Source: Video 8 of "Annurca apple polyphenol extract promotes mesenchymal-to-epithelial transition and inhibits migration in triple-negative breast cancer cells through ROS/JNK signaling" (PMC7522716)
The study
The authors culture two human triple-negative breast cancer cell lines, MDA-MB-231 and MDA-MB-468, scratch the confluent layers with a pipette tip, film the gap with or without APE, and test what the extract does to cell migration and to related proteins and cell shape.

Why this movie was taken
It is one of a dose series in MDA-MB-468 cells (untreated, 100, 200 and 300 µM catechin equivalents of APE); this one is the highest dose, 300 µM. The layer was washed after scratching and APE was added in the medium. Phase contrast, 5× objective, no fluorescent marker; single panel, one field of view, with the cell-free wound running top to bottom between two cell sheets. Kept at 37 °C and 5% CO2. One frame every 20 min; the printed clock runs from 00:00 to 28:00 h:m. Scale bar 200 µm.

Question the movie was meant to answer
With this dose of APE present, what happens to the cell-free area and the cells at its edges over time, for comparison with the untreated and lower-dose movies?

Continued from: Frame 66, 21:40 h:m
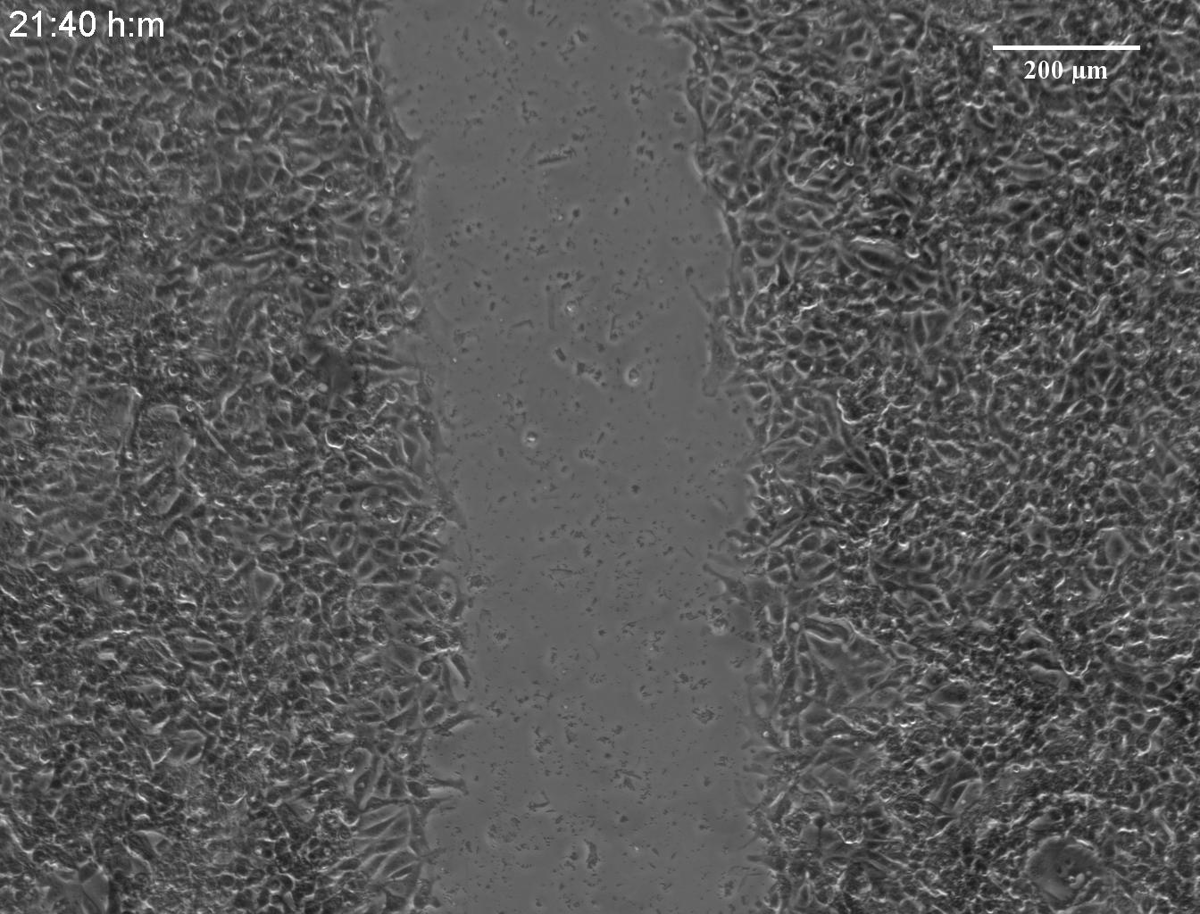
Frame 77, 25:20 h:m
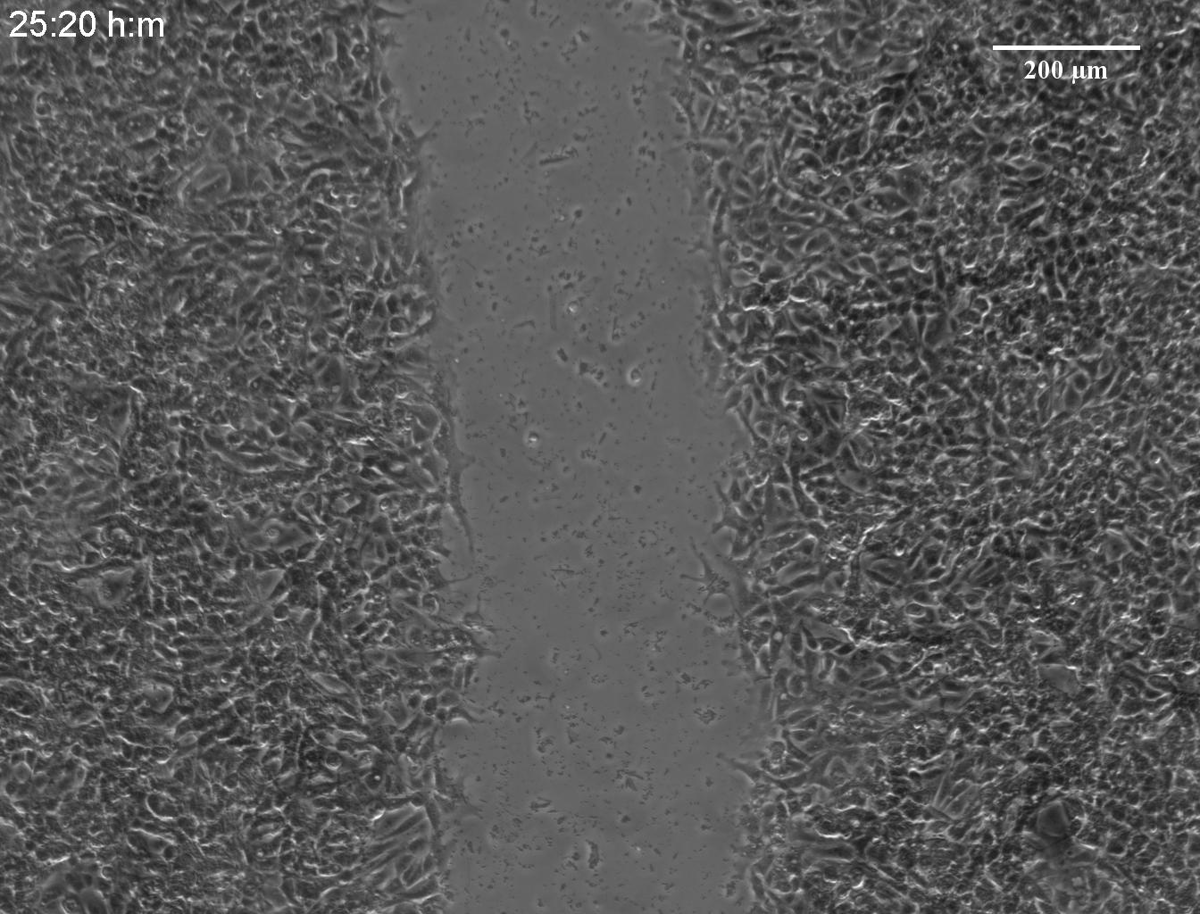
Both sheets are still migrating collectively after 25 hours in APE, but closure has slowed. Relative to fixed debris, the right margin gains about 20 µm and the left about 10 µm on average in 3 h 40 min, ranging locally from nothing to about 40 µm, and the gap narrows to roughly 330–410 µm. At about 8 µm/h the gap now closes at well under half its mid-movie rate, and focus stays steady here, so this is real slowing.

More edge cells now extend pointed processes. Midway down the right margin, the cell site noted at 21:40 becomes star-shaped, with several thin extensions into the wound, probably probing or gripping the substrate, yet thin strands still appear to tie it to the sheet. Just above the left wedge, a spindle-shaped cell lies stretched along the edge and persists for hours, consistent with tension between neighbours. Followers partly fill the recesses around the lower left processes. Deep in the right sheet, small cell outlines begin to cross the giant flat cell, probably as neighbours crowd over it.

Widespread rounding or detachment is still absent. The slowing could therefore reflect weaker traction, less follower push or less division rather than overt toxicity, and this movie cannot separate them.

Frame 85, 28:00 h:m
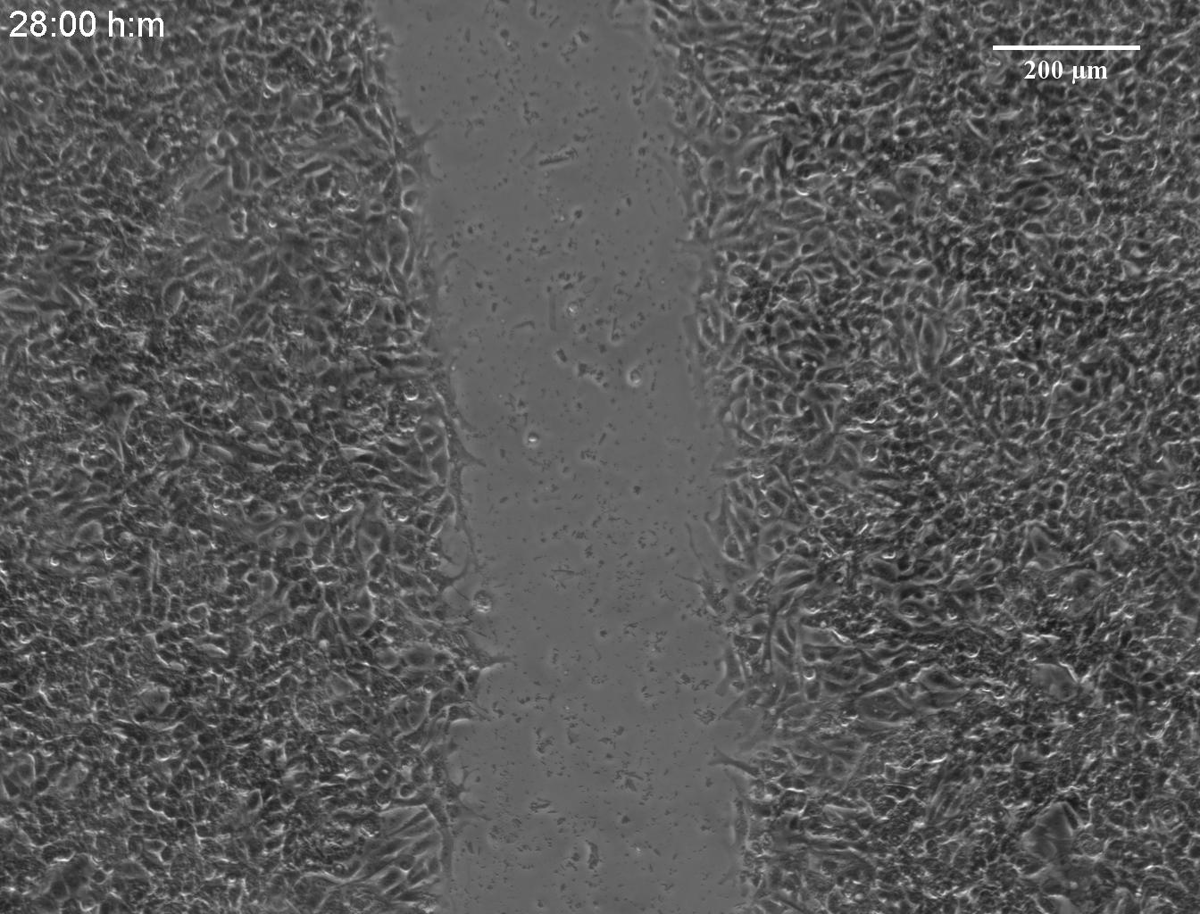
Both sheets still creep inward at 28 hours in APE, but the slowing has deepened on both margins. Relative to fixed debris, each gains on average only about 5–10 µm in 2 h 40 min, with local gains up to about 25 µm, leaving a gap of roughly 300–400 µm. The wound has therefore lost nearly 60% of its starting width without closing.

On the right, neighbours draw level with the star-shaped cell, so followers again absorb a local lead. Left edge cells keep long, thin processes, some curved along the margin, yet gain little: probing alone probably does not pull the sheet forward.

Just above the left wedge, a small edge cell pulls in its pointed processes and rounds up around 26:00, then sits as a bright, granular ball on bare substrate, apparently apart from the sheet. It stays rounded for about 2 h without dividing, which fits a dying or detaching cell, or one held in mitosis; no label tells these apart. It is the only edge cell I see do this, so it does not show general toxicity.

Deep in the right sheet, the old giant cell is now largely hidden under small cell outlines, consistent with crowding there. The sheets stay attached, so this dose permits sustained motility without overt toxicity; the effect of APE itself can only be judged against the untreated movie.

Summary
After a scratch, the MDA-MB-468 cells close the gap as two cohesive sheets. Edge cells probably grip and pull on the substrate while junctions, inferred here because leading cells stay tethered, keep followers attached. At 00:00 the sheets were intact, with torn, locally heaped margins about 750–920 µm apart. By 03:00 both had advanced, probably helped by re-spreading of folded cells. From about 05:20 to 21:40 each margin then moved at roughly 10 µm/h on average, narrowing the gap from about 650–820 to 380–450 µm, with a first hint of easing after 18:00. Local leads, such as the left wedge and a star-shaped cell at the lower right margin, formed and were partly or wholly caught up by neighbours. Cells behind the lower right front became larger and flatter by 14:20–18:00, so spreading probably helped cover ground. After 21:40 the average pace fell to about a third, while pointed processes became common at the edges. At 28:00 the gap was still open at about 300–400 µm, with both sheets attached and no widespread rounding; one edge cell had rounded up apart from the left margin.

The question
With 300 µM APE, the cell-free area shrinks steadily but does not close: nearly 60% of its starting width is lost by 28:00. Edge cells, with that one exception, remain joined and attached; early narrow fringes give way to more pointed processes and elongated cells. Frames 00:00, 05:20, 14:20 and 21:40 show sustained advance; 28:00 shows the open gap and late slowing. Measured the same way, the untreated movie starts with a similar gap and closes faster: about 25 against 22 µm/h between 05:20 and 18:00, with roughly 55% against 45% of the width lost by 18:00 and about 70–75% by 28:00. The 100 and 200 µM movies close less than this one, about 45% and 40% by 28:00. All three treated fields thus lag the control, but not in order of dose, and with one field each the difference could include field-to-field variation. The movie cannot separate motility from division, or exclude toxicity below what phase contrast reveals.

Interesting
Closure slows late (21:40–28:00) while many edge cells bear pointed processes. Both also occur in the untreated movie, and pointed cells appear here by about 16:00, before the clear slowing, so neither is specific to APE and the processes need not cause the slowing. Medium exhaustion or falling cell supply may contribute. I am fairly sure of the timing, not of a cause. Live actin and paxillin imaging, a medium change and replicate fields would test it.

Large, smooth patches appear within the sheets. At least two are single, very spread cells with a bright round inclusion, one well over 100 µm long and clear from the first frame. Similar giant cells sit in the 100 µM movie at its start. They are probably polyploid cells already in the culture rather than a response to APE; other patches could be thinning under tension. Nuclear and membrane labels, with DNA content, would identify them.

The left wedge repeatedly leads but never becomes a long finger, and on the right neighbours draw level with both star-shaped cells. Edge tension and junctional coupling may restrain leaders; in other epithelia a leader's territory extends only as far as forces are transmitted through the sheet [PMC6110746]. I am moderately confident in the pattern, less in the mechanism. Laser cuts along the edge, E-cadherin disruption and traction-force microscopy would test it.

One left edge cell rounds up around 26:00 and stays round for about 2 h without dividing. It could be dying or arrested in mitosis; APE raises the G2/M fraction and causes apoptosis in the related MDA-MB-231 line [PMC6736874]. A single cell proves neither. A chromatin label and a caspase reporter would tell.

